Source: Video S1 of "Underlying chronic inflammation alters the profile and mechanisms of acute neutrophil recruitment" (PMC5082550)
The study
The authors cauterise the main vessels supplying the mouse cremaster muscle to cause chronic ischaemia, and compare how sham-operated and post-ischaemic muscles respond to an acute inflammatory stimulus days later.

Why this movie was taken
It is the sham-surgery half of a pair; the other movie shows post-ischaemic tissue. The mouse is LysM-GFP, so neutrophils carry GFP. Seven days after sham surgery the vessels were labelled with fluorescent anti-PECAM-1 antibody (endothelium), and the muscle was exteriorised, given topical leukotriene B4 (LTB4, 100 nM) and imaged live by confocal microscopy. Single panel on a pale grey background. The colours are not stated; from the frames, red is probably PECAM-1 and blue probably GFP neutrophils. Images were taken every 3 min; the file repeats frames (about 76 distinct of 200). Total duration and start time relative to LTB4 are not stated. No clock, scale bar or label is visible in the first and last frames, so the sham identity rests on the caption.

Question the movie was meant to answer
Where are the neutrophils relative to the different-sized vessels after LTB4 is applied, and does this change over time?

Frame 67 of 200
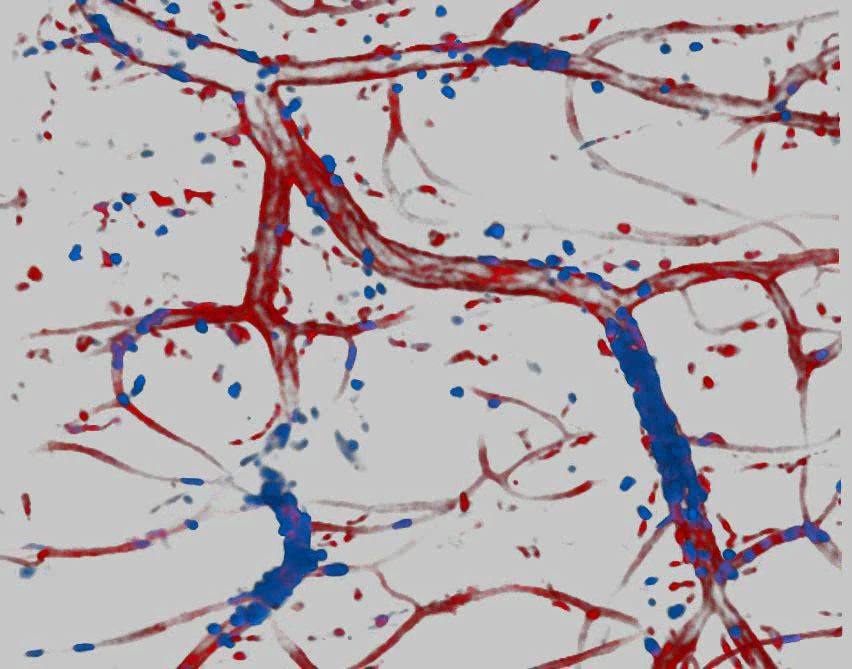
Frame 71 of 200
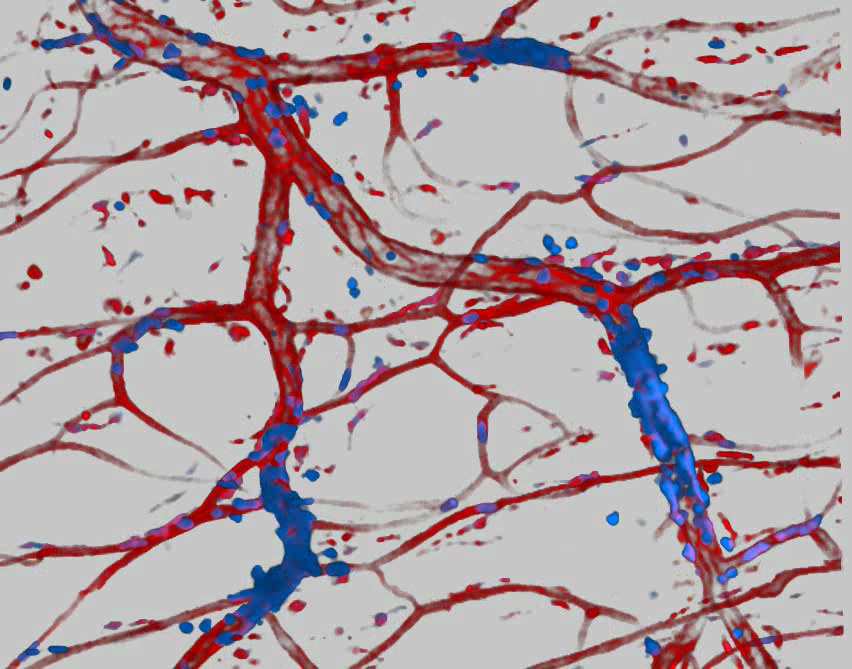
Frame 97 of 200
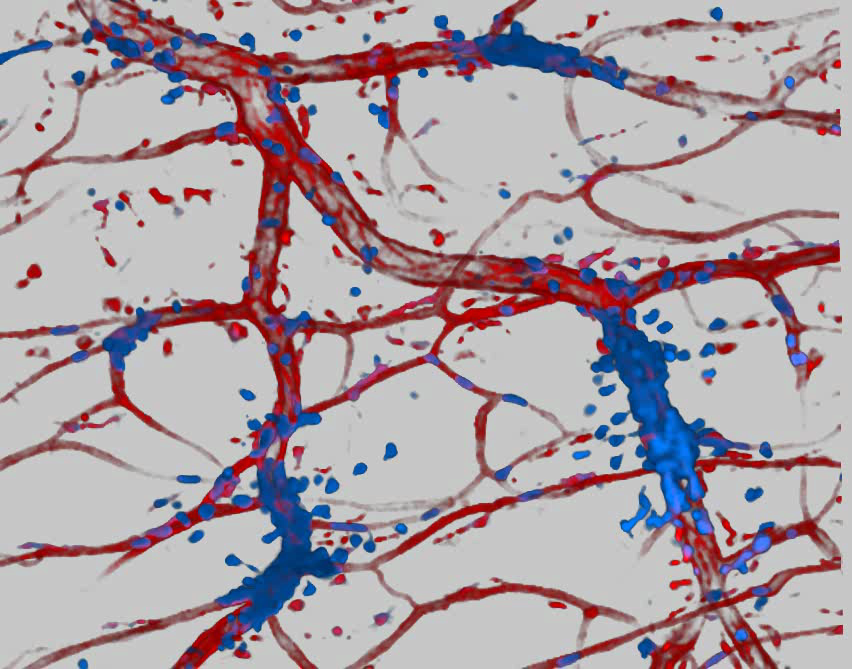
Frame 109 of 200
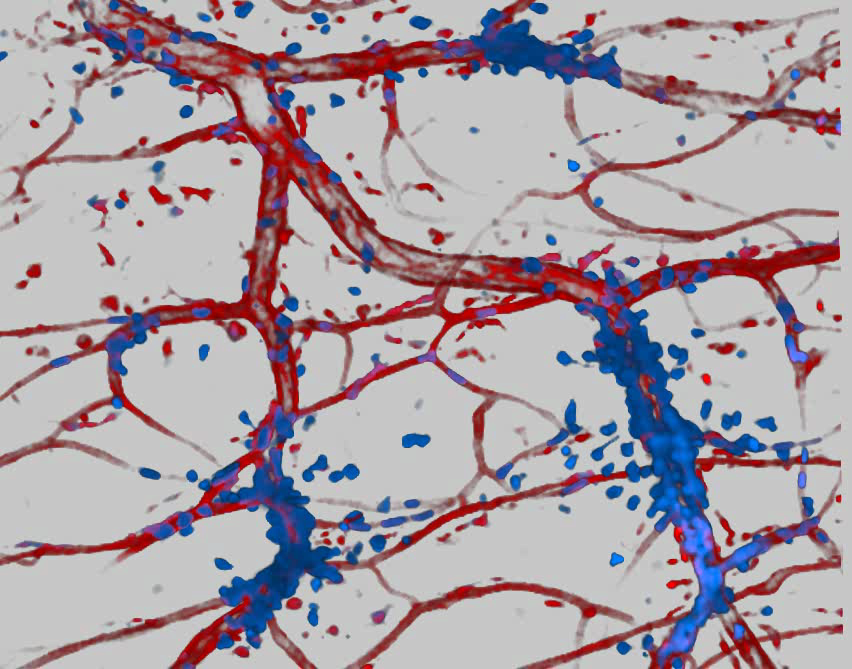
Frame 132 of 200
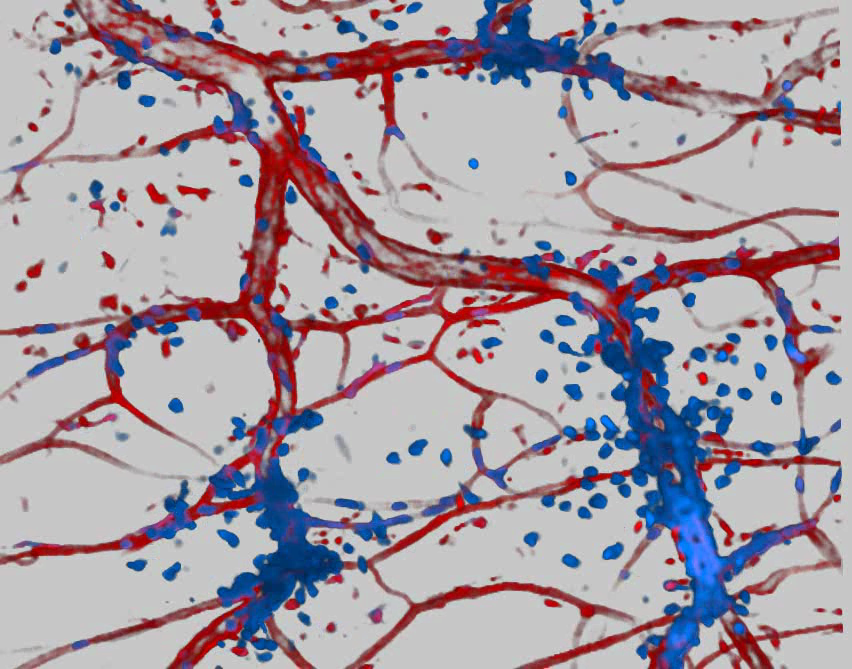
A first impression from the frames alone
A second, abrupt filling event builds upward from below while the first mass is already emigrating. Seen: at 97 the lower trunk is mostly PECAM-1 wall with lined cells; at 99 neutrophils appear in the vessel below the junction; at 105 a column spans the junction; by 109 the lower trunk is full and smooth. This is much faster than the first build-up and comes after exit has begun above. Inference: recruitment seems to come in at least two episodes, perhaps because the first mass or its emigrating cells changed flow, released secondary attractant, or because aggregates or stalled blood arrived. Pressure on the perivascular space or platelets could contribute. Sampling cannot separate rapid individual capture from an aggregate.

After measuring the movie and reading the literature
A venule branch packs with neutrophils within minutes
In one LTB4-treated mouse muscle, a side branch about 50 µm long went from empty to packed with neutrophils between two consecutive images, and over the next two images the column extended to join an older neutrophil mass whose cells were already leaving the vessel; why this happened cannot be told from the movie.

What cannot be tested comes first. Nothing in this movie measures blood flow, its direction, platelets or attractants, so the cause is open. The event was counted once, in one vessel territory of one animal, and 0 of 1 other movie repeats it. Its first two steps also coincide with the largest optical disturbance apart from the refocus at 74: whole-frame wall agreement is 0.87 at 101 and 0.84 at 104.

What is seen. Topical LTB4 makes neutrophils stick in venules and then leave. The right trunk fills over several volumes, its upper part taking four intervals to go from 0.28 to 0.79, although its middle part also rose quickly at the start (0.42 to 0.73 in two). Cells emerge around it by frames 77-83. The file contains 45 real volumes, so 97, 101, 104 and 108 are consecutive. The branch below the lower junction, empty for nine volumes, goes from 0.00 to 0.59 in one interval; the junction follows (0.26, 0.59, 0.80), and the lower trunk last (0.23, 0.37, 0.90). The branch step holds in 9 of 9 analysis settings. Among 572 vessel tiles, six events exceed a 0.5 step, and this is the only one covering more than a single tile.

Is it optical? Refocusing does create steps: all four S2 steps above 0.4 are at its refocus. But the stronger S1 refocus at 74 moved this path by at most 0.23, the branch was empty in both focus states on either side of it, and the lower trunk fills at 108 after agreement has returned to 0.94. A matched-optics control failed. I keep 15% for an optical origin of the branch step; the trunk step is safer.

Cause, inferred. Assumed flow and blood counts suggest normal delivery could just fill the branch if nearly every neutrophil stayed. A side branch gains cells in the same intervals and the straight daughter does not. I favour local flow slowing or stoppage (45%), then a lodged aggregate (22%), then a rapid adhesion or relay wave (15%). Against a simple back-up behind the old mass, filling starts away from it. 'Second recruitment episode' is not supported for the field: total area has no second step.

The paper shows one still and reports only that exit is venular. Neutrophil-dependent loss of venular perfusion in inflamed cremaster is published (PMC6828708). What remains new is the time course of one segment. Second-scale imaging with tracer and platelet label would decide.

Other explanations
1. A neutrophil or neutrophil-platelet aggregate, or a stalled slug of blood, lodging in the branch (about 22%). For: compact column in one interval. Against: later growth is stepwise and the column stays for the remaining volumes. Untested: no platelet label.

2. Rapid individual capture after a local rise in adhesiveness, including secondary attractant (about 15%). For: later extension of about 36 then 72 px per interval (roughly 20-45 µm per 3 min), the first near crawling speed. Against: nothing accumulated in the branch for nine volumes, then it filled in one. Untested: no mediator data.

3. Depth or rendering change revealing a pre-existing column (about 15%, raised from 8%). For: agreement dips frame-wide at 101/104 (0.87, 0.84), and refocusing makes steps in both movies. Against: the largest path change at the stronger S1 refocus is 0.23, against 0.59; the branch was empty under two focus states (before and after 74); the column stays when agreement recovers; the lower trunk, visible throughout, fills at 108 with agreement 0.94. The needed control, matched optics before and late, failed (0.63-0.67).

4. Unrecorded time gap at 97/101 (about 3%). Frame difference and cell displacement are raised, but turnover in other vessels is ordinary (0.48 against 0.44-0.48).

Perivascular pressure is not testable here.

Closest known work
Nearest opened: PMC6828708 (passages). LPS-inflamed mouse cremaster has more non-perfused venules, fewer after neutrophil depletion; adherent neutrophils alter local flow and favour platelet aggregation. Same: tissue and neutrophil-dependent venular flow failure. Differs: LPS and photochemical thrombosis, platelet focus. Left as new: only the time course, one segment filling in one interval and the column extending to an older mass, in 1 vessel territory.

PMC2365375 (passages): topical LTB4 on hamster cheek pouch gives immediate adhesion that wanes, most cells leaving the lumen in 10-12 min. Same stimulus and sequence; no packing or late fill in the passages returned.

PMC11196655 (passages): 3D imaging of cremaster diapedesis; no segment filling in the passages returned.

Not opened, abstract openings only: PMC7372224 (LTB4-relayed swarming, interstitial), PMC10906226 (neutrophil-platelet aggregates in lung microvessels), PMC6456621 (preferred exit sites).

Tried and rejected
Whole-field second wave: no, total blue area has no second step. Long time gap: unlikely, not excluded. Matched-optics control before and after: attempted, failed to match, so not used. S2 repeat: none outside its refocus. Late emptying after frame 166 not interpreted, because agreement also dips at 169 (0.88). A jump of upper trunk from 0.76 to 0.96 at 74 is discarded as refocus. Flow direction, flow speed and platelets cannot be measured.

